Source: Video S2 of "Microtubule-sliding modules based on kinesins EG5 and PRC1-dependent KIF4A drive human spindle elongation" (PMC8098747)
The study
The authors remove or inhibit proteins of the mitotic spindle, alone and in combination, in cultured human cells and film division, to test which of them contribute to spindle elongation in anaphase. Two of these are PRC1, a crosslinker of antiparallel microtubules, and EG5, a plus-end-directed kinesin motor.

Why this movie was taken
It repeats an siRNA experiment using an inducible CRISPR-Cas9 PRC1 knockout (KO) line of human RPE-1 cells. Three panels are stacked, one condition each: top, KO not induced (control); middle, PRC1 KO induced with doxycycline; bottom, induced PRC1 KO with EG5 inhibited by the small molecule STLC (40 µM; label "Eg5 inh."). Cyan is SiR-DNA (100 nM), which stains chromosomes; spindle microtubules and poles are not labelled. Live swept-field confocal imaging, one frame every 15 s; the printed clock runs from 0 to 435 s in each panel. Scale bar 1 µm.

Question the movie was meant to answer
How do the chromosomes move and where do they end up over time in each of the three conditions, and do the conditions differ?

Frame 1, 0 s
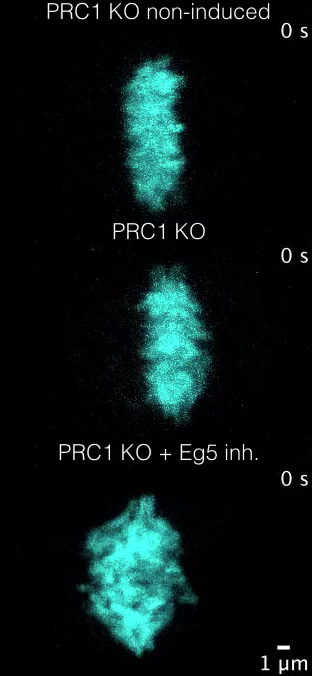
Each panel shows the chromosomes of one dividing RPE-1 cell, held by a spindle we cannot see. Normally, kinetochore fibres tie sister chromatids to opposite poles. At anaphase, cohesin is cleaved, the fibres shorten and pull the sisters poleward (anaphase A), and the spindle elongates (anaphase B). Work in other human cells ties elongation largely to antiparallel microtubules sliding apart in the midzone. PRC1 crosslinks those overlaps and helps recruit KIF4A, while EG5, a tetrameric kinesin, can walk toward both plus ends and push them apart. Removing PRC1 alone, then also blocking EG5, asks whether the two can compensate for each other. With poles unlabelled, chromatid separation must stand in for elongation, and it combines both movements.

All three cells are at late metaphase or the very start of anaphase, as no cell yet has two distinct chromatid masses. The control chromosomes form a compact plate about 12 µm long and 4–5 µm thick, and the PRC1 KO plate is similar, with slightly more ragged edges, so PRC1 loss has not prevented alignment here. The doubly perturbed cell's chromosomes are looser and nearly twice as thick, with arms protruding; its sisters may already be parting, or its plate may be less ordered. Its roughly aligned array suggests a bipolar spindle, so STLC was probably added after the spindle formed, since earlier EG5 inhibition typically gives monopoles.

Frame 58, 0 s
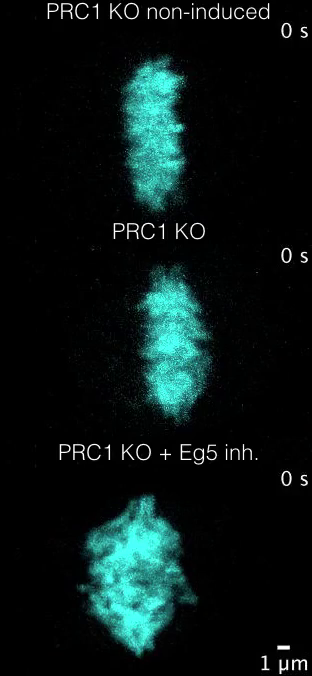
The chromosomes have not moved in any of the three cells, because the clock still reads 0 s and this is the same time point held on screen. The stillness therefore says nothing about the spindle: it is not evidence of a metaphase pause or of stalled kinetochore fibres, since living plates normally jitter as their fibres grow and shrink, and even the finest chromosome arms here are unchanged.

The starting comparison stands. The control and PRC1 KO cells still hold single compact plates, while the chromosomes of the cell lacking PRC1 and EG5 activity are spread more widely along the presumed spindle axis. Whether its sisters have begun to part or its plate is simply less ordered remains open. If that cell is already slightly further into anaphase, its later separation should be judged by how much it gains from here, not by absolute distance alone.

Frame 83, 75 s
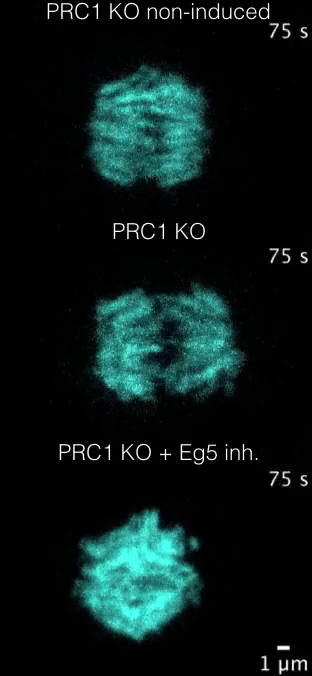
Sister chromatids are now being pulled apart in the control and PRC1 KO cells, so losing PRC1 has not blocked early anaphase. From 15 s, the control's chromosomes spread steadily, from about 5 to 10 µm between their poleward faces, with trailing arms still spanning the middle. The PRC1 KO cell is a little faster, from about 6 to 12 µm. A bright strand of chromatin, probably lagging sister arms, still crosses its midplane at 60 s but has parted by 75 s as a gap opens beside it, while other arms still bridge the two sides. Kinetochore-fibre shortening and spindle elongation could both contribute; EG5 may help push the poles apart without PRC1.

With EG5 also inhibited, the array's outer ends gain only about 1 µm along the spindle axis, although the bulk of the chromatin shifts outward slightly within it. The array narrows across that axis, as the control's does, and a faint slit already hinted at 0 s lengthens along the axis, but no two masses emerge. This suggests weak separation force, probably little elongation, although delayed or incomplete anaphase entry remains possible.

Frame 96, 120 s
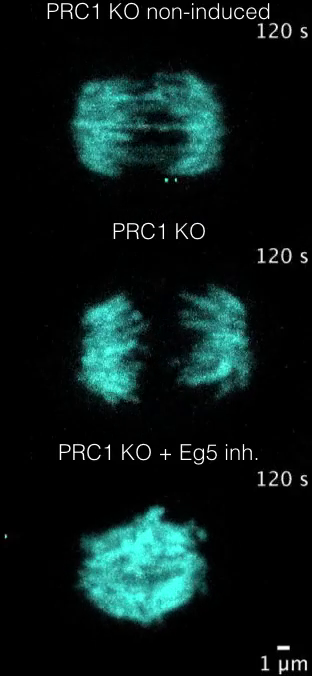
The control's sister chromatids are still being pulled poleward, and the distance between their outer faces grows from about 10 to 12.5 µm. Thin chromatin threads still cross the midzone, probably trailing sister arms that are resolving late, since topoisomerase II must finish untangling sister DNA. The PRC1 KO cell's masses part faster: their mean separation grows by nearly 3 µm, against about 2 µm in the control. Their outermost tips move only from about 12 to 14 µm apart because arms that stuck out poleward are drawn in. The last arms bridging the KO midplane at 90 s have parted by 105 s, leaving two masses with arms trailing behind. This cell could be pulling harder, resolving its arms sooner or running slightly ahead in anaphase. PRC1 is dispensable for this separation, and EG5 may be compensating.

With EG5 also inhibited, the chromosomes stay about 10–10.5 µm along the axis, while the array narrows across it by about 1 µm. Kinetochore fibres may be drawing the chromosomes toward poles that barely part, though failed sister separation is not excluded.

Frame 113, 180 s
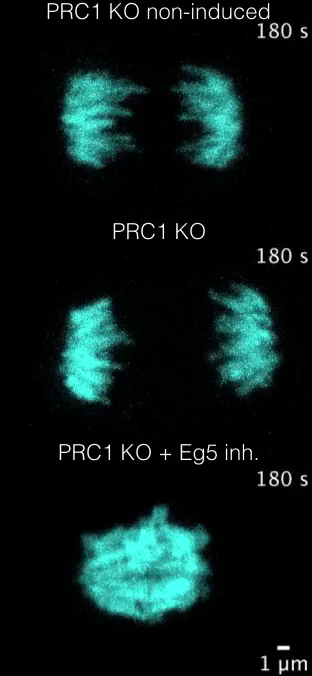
The control's sister chromatids finish disentangling: the threads across the midzone part from about 150 s, leaving a clear gap by 180 s, with trailing arms still pointing toward it. The outer faces move from about 12.5 to 15 µm apart. In the PRC1 KO cell they go from about 14 to 18 µm, and the inner gap more than doubles. RPE-1 metaphase poles lie about 14 µm apart by electron microscopy (PMC11346515), and about 16 µm apart in this study's siRNA control. The KO separation exceeds both, so its poles have almost certainly moved apart: the spindle elongates even without PRC1. The control is only reaching that range, but since poles lie beyond the chromosomes, it is probably elongating too. The faster KO separation fits other work in which PRC1-bundled midzones resist hypersegregation (PMC13081819), though one cell cannot establish this.

With EG5 also inhibited, the chromosomes stay about 10.5 µm along the axis, their narrowing has almost stopped, and even protruding arms hardly move. This looks like a stall rather than elongation, consistent with EG5 driving sliding when PRC1 is absent. Without a cohesin or anaphase marker, failure to enter anaphase remains possible.

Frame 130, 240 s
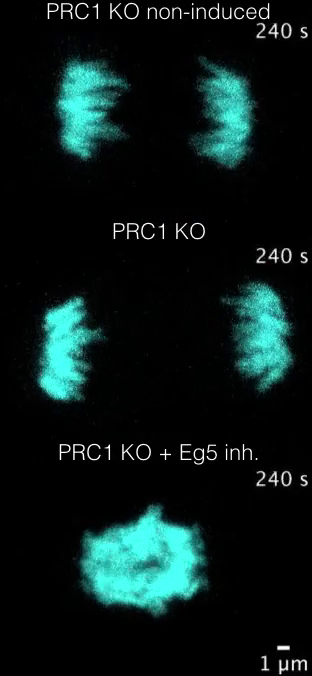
Spindle elongation is now probably driving most of the separation in the control and PRC1 KO cells, and their chromatid masses keep moving apart, somewhat more slowly than before. The outer faces go from about 15 to 16 µm apart in the control and from about 18 to 21 µm in the KO, so the KO cell gains about twice as much. This strengthens the case that sliding continues without PRC1, perhaps with less crosslinker drag. In both cells the inner gap widens more than the outer distance, because trailing arms are drawn in toward their own masses; this need not mean denser chromatin, since RPE-1 chromosome volume does not fall during anaphase (PMC11346515).

In the cell also lacking EG5 activity, the chromosomes remain one array about 10.5 µm along the axis, but from about 210 s it tightens slightly across the axis and its SiR-DNA signal brightens. The chromatin-poor slit at its centre stands out more against this denser surround. It runs along the axis, not across it, so it does not mark a gap opening between separating sisters. Whether sister chromatids have parted remains unresolved.

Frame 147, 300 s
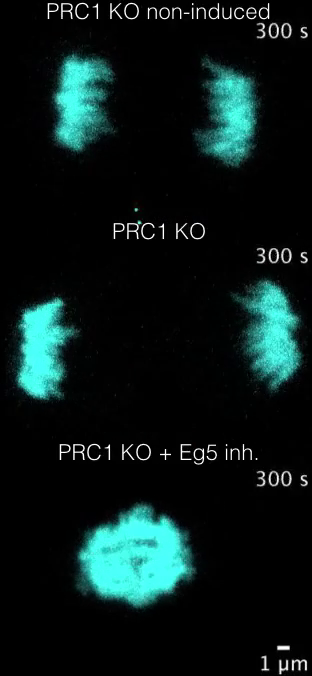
The spindle lacking PRC1 is probably still elongating while the control's nears its limit. The control's chromatid masses move only from about 16 to 16.5 µm apart at their outer faces, and their inner gap widens more because trailing arms are still being drawn in. The KO masses separate steadily at about 2.5 µm/min, from about 21 to 23.5 µm, now far beyond a metaphase spindle's length, so kinetochore-fibre shortening cannot account for this gain. Missing PRC1 crosslinks, and the KIF4A they normally recruit to limit midzone microtubule growth, may leave sliding poorly braked.

With EG5 also inhibited, the chromosomes draw together into a smaller, rounder array, shrinking from about 10.5 to 9.5 µm along the axis and slightly across it. The spindle is probably shortening, because outward push is lost or because dynein pulls inward; HSET is a less likely source, since removing it shortens RPE-1 spindles (PMC9393730). STLC added in metaphase makes most RPE-1 spindles collapse toward monopoles in that work, so shortening without anaphase is a real alternative. A tilting spindle could add to the shortening along the axis, but would not by itself narrow the array across it.

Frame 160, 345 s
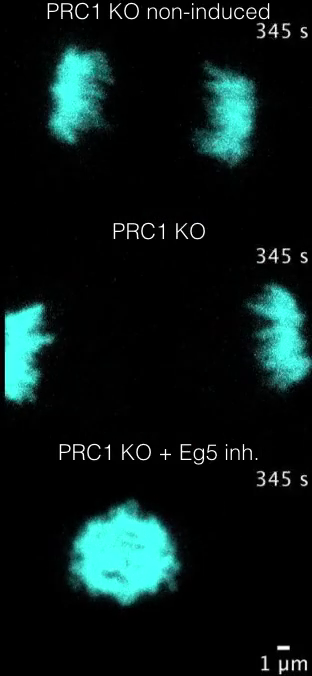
The spindle lacking PRC1 keeps elongating and even speeds up, while the control's has nearly stopped. The KO chromatid masses now part at about 3–3.5 µm/min, up from about 2.5 µm/min, moving in opposite directions, and their inner gap widens by nearly 3 µm. One mass runs into the panel edge and the other reaches it by 345 s, so the outer distance can no longer be measured, but trailing arms still protrude. The gap therefore grows mainly because whole masses move apart, not because arms retract. The control masses gain only about 0.3 µm. This strengthens the idea that PRC1 crosslinks, or the KIF4A they recruit, normally help limit elongation; whether EG5 drives the KO's movement is untested by this panel alone.

With EG5 also inhibited, the chromosomes tighten slightly along the axis into a nearly circular array about 9 µm across, with arms projecting all round. The earlier slits fade while another persists off-centre, so these gaps probably mark chromosome packing rather than a division plane; the SiR-DNA signal is now mostly saturated, so finer structure inside the array is lost. The spindle may be shortening or collapsing, or tilting toward the viewer.

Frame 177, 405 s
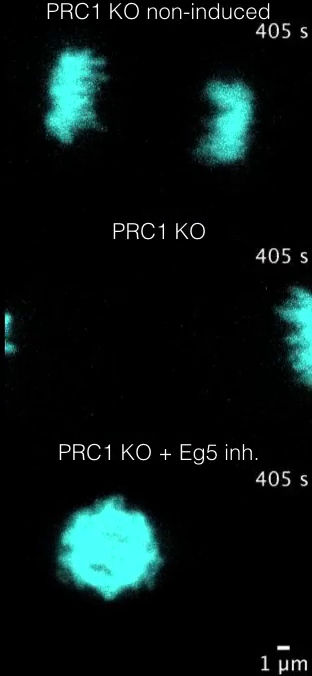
The PRC1 KO cell's sister chromatid masses are driven apart ever faster, while the control's have essentially stopped. The KO masses move in opposite directions, widening the inner gap from about 16 to 21 µm, at about 4 µm/min at first and about 7 µm/min at the end. The gap alone now exceeds the control's whole outer distance, which stays near 17 µm. Because trailing arms still protrude, whole masses are travelling, although only their inner parts remain in view. If antiparallel overlaps have nearly run out, EG5 sliding may be joined or replaced by cortical dynein or by the cell halves pulling apart, with no PRC1-bundled midzone to resist. The control chromatids mainly draw in their arms.

With EG5 also inhibited, the chromosomes remain one round array about 9 µm across. It drifts about 1 µm as a unit, carrying the same slit, so the packing now looks stable. It lacks the cleared centre of a typical monopolar rosette, so collapse to a monopole is not established, and neither is sister separation.

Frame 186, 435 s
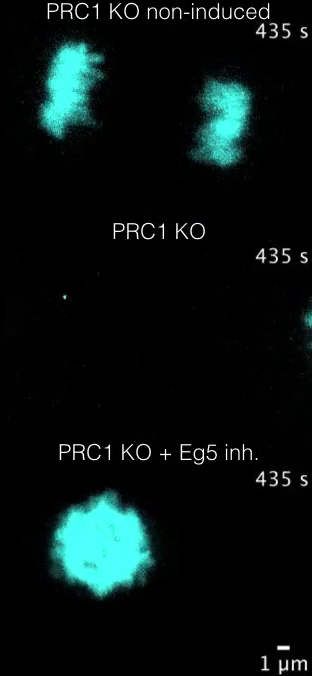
The PRC1 KO cell's chromatid masses are still being carried apart at the end of the movie, while the control's separation has plateaued. One KO mass leaves the view by 420 s. The other moves outward about 2.3 µm in 30 s, leaving a chromosome-free span of at least 24 µm. Since the gap was about 21 µm at 405 s, it has grown by at least 6 µm/min, with no sign of a brake, although daughter-cell movement may add to spindle elongation. The control masses remain about 17 µm apart and drift together, while the line joining them continues to rotate slightly.

With EG5 also inhibited, the chromosomes remain a single array about 8.5–9 µm across, drifting as a unit while its pockets partly fill. No second mass ever emerges. In these cells, PRC1 loss permits exaggerated separation, and adding EG5 inhibition abolishes it, consistent with EG5 driving elongation without PRC1. There is no EG5-inhibited panel with PRC1 present, but in other work STLC added in anaphase does not significantly slow RPE-1 spindle elongation (PMC9393730), so EG5 appears dispensable when PRC1 is there. The array's anaphase entry remains unproven.

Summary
In anaphase, kinetochore fibres pull sister chromatids poleward while sliding antiparallel microtubules elongate the spindle. Spindle and poles are unlabelled here, so elongation is inferred from chromosome movement.

In the control, the compact plate at 0 s splits. Its outer faces are about 10 µm apart at 75 s, threads between the sisters part after 150 s, and separation slows after 240 s to a plateau near 17 µm by 345–435 s. While the distance holds, the masses draw in their trailing arms.

The PRC1 KO cell separates its sisters faster from the start, reaching about 21 µm by 240 s, beyond the usual length of a metaphase spindle. Whole masses then keep moving apart, speeding up after 300 s, until one leaves view by 420 s and the other is almost gone at 435 s.

With EG5 also inhibited, chromosomes that start as a loose, broad array never form two masses. The array stays about 10–10.5 µm along the presumed spindle axis to 240 s, then contracts into a round cluster about 8.5–9 µm across. EG5 probably drives elongation without PRC1, and PRC1 probably helps limit it.

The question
The movie shows clearly how the chromosomes in these three cells differ, but answers only partly whether the conditions do. Control chromatids separate and settle about 17 µm apart (240, 345 and 435 s). PRC1 KO chromatids separate further without a plateau, leaving a chromosome-free span of at least 24 µm; their true end point lies outside the view (345 and 435 s). With EG5 also inhibited, the chromosomes remain one array throughout (75–435 s).

There is one cell per condition, no EG5-inhibited control with PRC1 present, and no proof that the third cell entered anaphase; the knockout, about 90% efficient in the population, is not shown in these cells. Companion movies of the study fill some gaps. A cell with EG5 inhibited alone still elongated its spindle and segregated its chromosomes. A cell with PRC1 siRNA and EG5 inhibited shortened its spindle from about 14 to 9.5 µm, then separated its kinetochores only a few micrometres. A PRC1 KO cell with EG5 inhibited parted its chromosomes into two rows a short way. These favour PRC1 and EG5 compensating for each other, but this movie alone does not establish it.

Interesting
1. The PRC1 KO masses speed up late: separation is about 3 µm/min from 180 to 300 s, and the inner gap then widens at about 4 and finally 7 µm/min. Cortical dynein or daughter cells pulling apart may take over once midzone links fail. The speed-up is fairly sure, its cause unsure. Label poles, midzone and cell membrane, then cut the midzone by laser or deplete NuMA.

2. The doubly perturbed array shrinks and rounds up without clearing its centre. The spindle could be shortening after anaphase onset, or collapsing without it, as most RPE-1 spindles do when STLC is added in metaphase (PMC9393730); tilt could contribute. The rounding is clear, the cause open. Image centrosomes, tubulin and a securin or cyclin B1 reporter in three dimensions, with and without dynein inhibition.

3. The control masses slide out of register after 240 s: the line joining them rotates from about 4° to 13° while its length barely changes. The spindle may be swinging, or the daughters moving as they divide. The rotation is clear in this one cell, its cause unsure. Track poles and cell outline in many cells, with and without dynein-anchor depletion.

